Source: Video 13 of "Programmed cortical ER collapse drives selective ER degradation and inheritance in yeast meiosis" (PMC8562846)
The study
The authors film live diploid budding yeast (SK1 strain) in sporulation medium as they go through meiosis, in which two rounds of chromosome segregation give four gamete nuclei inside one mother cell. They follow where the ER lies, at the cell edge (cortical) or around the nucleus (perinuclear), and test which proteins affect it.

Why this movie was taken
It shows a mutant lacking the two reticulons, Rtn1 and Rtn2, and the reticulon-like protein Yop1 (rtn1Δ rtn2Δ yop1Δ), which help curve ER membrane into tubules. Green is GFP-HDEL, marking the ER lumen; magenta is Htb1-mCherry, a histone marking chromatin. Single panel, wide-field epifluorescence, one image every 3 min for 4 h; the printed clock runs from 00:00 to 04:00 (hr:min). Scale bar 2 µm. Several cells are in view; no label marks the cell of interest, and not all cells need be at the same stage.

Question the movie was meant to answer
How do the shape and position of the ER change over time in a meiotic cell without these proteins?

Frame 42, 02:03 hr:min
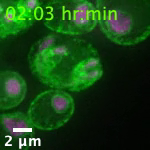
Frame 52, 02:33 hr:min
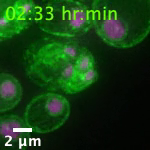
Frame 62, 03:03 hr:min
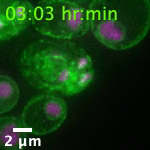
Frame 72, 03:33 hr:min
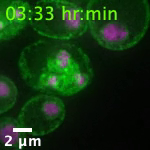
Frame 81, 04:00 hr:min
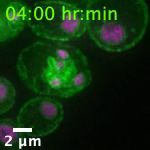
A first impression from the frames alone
Inner ER and all visible gamete nuclei snap from two territories into one compact central mass within about 6 min. Seen in frames: at 3:18 the HDEL-labelled ER is split between a hazy mass over the probable vacuole and a dense mass at the right end. By 3:24 it is one bright mass, the left half of the cell is nearly ER-free, and the nuclei sit around the mass. The arrangement then lasts to 4:00, while neighbours barely change. For about an hour before, the layout changed only slowly, so this looks like the release of a constraint rather than gradual drift. Inference: prospore membranes closing and rounding is the likeliest cause. Abrupt vacuole swelling that pushes ER and gametes aside could also do it. The cell may have rolled, because its cortical strands change in the same step.

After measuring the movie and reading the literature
Abrupt interior change: membrane rounding or cell roll
In one mutant yeast cell, late in meiosis, the inner ER and gamete nuclei change layout within 3 to 6 minutes and then stay put; the images cannot decide whether the new spore membranes rounded up or the cell simply rolled.

The test that would settle the cause cannot be run on these files: there is no prospore-membrane marker, full z-stack or wall landmark. The one landmark available, cortical ER, changes in the same step as the interior, which counts against a purely internal cause.

Seen, in one cell: between 3:18 and 3:24, mostly in one 3-min step, the inside of a late-meiotic triple-mutant cell re-arranges. ER correlation falls to 0.82 and chromatin to 0.41, the lowest values from frame 36 on, while two neighbours and overall brightness are steady. The inner ER becomes about 7% more compact, the left side clears of inner ER, and the layout is broadly kept to 4:00. The left nuclei had already crossed the cell by 2:15, so before the step the ER, not the nuclei, lay in two territories.

Untested: why. One possibility is that the new spore membranes closed and rounded up. In the only movie opened with that membrane marked (Video 2, wild type), elongated sacs become round within one 10-min frame, with an isolated dip in the same correlation. The event here falls about 100-105 min after ER collapse, by my alignment to Fig. S3B, in the late tail of wild-type closure times. But 0 of 2 datable movies with the same markers, including one of the same mutant, show such a step in that window, and in Video 2 the mother-cell edge shows no large change.

The equal rival is that the cell rolled. Cortical ER edge correlation goes from about 0.7-0.9 to -0.04 and then is stable again; left-pole texture falls from 0.90 to 0.63 at lag 5. Only three central slices are projected, so a roll would reveal a new section. Video 12 has a likely roll hours later. Against a pure roll, no coherent shift restores the cortical pattern, the right-end patch hardly changes, and nuclear positions along the long axis mismatch by about 1 um, a weak argument given one dim nucleus. Patch dips also occur at other times without such an event.

I put rounding and rolling at about 40% each and vacuole movement at 10%; lysis is described as following gamete formation. The first reader's observation holds; its cause cannot be decided. The paper does not show this moment, since Fig. S3B ends about 90 min earlier, but it defines closure as an elongated-to-circular switch, and a review describes rounding up at closure. At most this is a known step seen in finer time in one mutant cell; otherwise it is a change of view. Interest is low.

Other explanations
A. Cell rolled about its long axis, alone or with internal change, about 40%. For: free-edge cortical ER correlation is 0.69-0.88 at every step 50-67, -0.04 at 67->68, 0.34 at 68->69, then mostly 0.70-0.93. Lag-5 patches: left pole 0.90 before, 0.63 across, 0.89 after; top 0.70, 0.33, 0.65. Only three central slices are projected, so a roll would show a new section. Video 12 changes in one step at 11:20->11:30 (0.79/0.60), resembling a roll. Against: right-end patch hardly changes (0.87, 0.82, 0.92); no coherent shift restores the edge pattern (best 0.42 at 26 deg). A pure axial roll keeps positions along the axis; projecting a check's nuclei on the tilt measured in a check (about 9 deg, right end up) by hand leaves a mismatch of about 10 px (1 um), whatever the identities. That shrinks to about 0.6 um if the cell also slid 5 px, which the silhouette position does not show. With a dim fourth nucleus this is weak evidence.
B. Vacuole swelling or shift, about 10%. For: a dark ER-poor area opens at left. Against: no marker, no cell swelling; lysis is described as following gamete formation.
C. Delayed second ER collapse, about 5%. For: end state resembles ER 'roughly bounded by the four gamete nuclei'. Against: cortical ER at both ends persists.
D. Focus or stage artefact, under 2%. Remainder: unidentified.

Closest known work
Nearest: PMC8562846 (source, opened): elongated-to-circular prospore membranes about 1 h after ER collapse, in WT with a marker, 10-min frames. Left as new: only a 3-min view of an abrupt re-layout in one triple-mutant cell, cause untested.
PMC10890087 (opened, passages): review; prospore membranes grow around each nucleus, 'rounding up and closing at the end of meiosis'; mother vacuole ruptures during spore maturation.
PMC6711709 (opened, passages): mega-autophagy and vacuolar lysis follow gamete formation; bears on the vacuole rival.
PMC8546617, PMC7828665, PMC4659569 (not opened, abstract openings only): Podospora RTN1/YOP in meiosis; late prospore-membrane development and shape mutants.

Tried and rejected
Nuclear argument against a roll, first made with the wrong sign of tilt (giving 1.3-2 um); with the tilt measured in a check it falls to about 1 um or less, so it was downgraded. Silhouette tracking: edge jitter 1-7 px at the 90th percentile, no verdict. Long-axis ER profile: r 0.99 to 0.93 then 0.88, mildly against a pure axial roll but depends on the focal slab. Earlier-frame cortex control: the top patch also fell to 0.21 at 39->40 and the left pole to 0.65 at 51->52 without a comparable event, so single-step patch dips are not specific to rolling; the lag-5 loss and edge profile are stronger. V2 mother-edge strip has no large drop at 20->21 (0.75 green, 0.61 membrane), so internal rounding there left the edge mostly unchanged, unlike here: against rounding alone. Focus, splice and scaling rejected. The cell-edge estimate in a check failed and was not used.

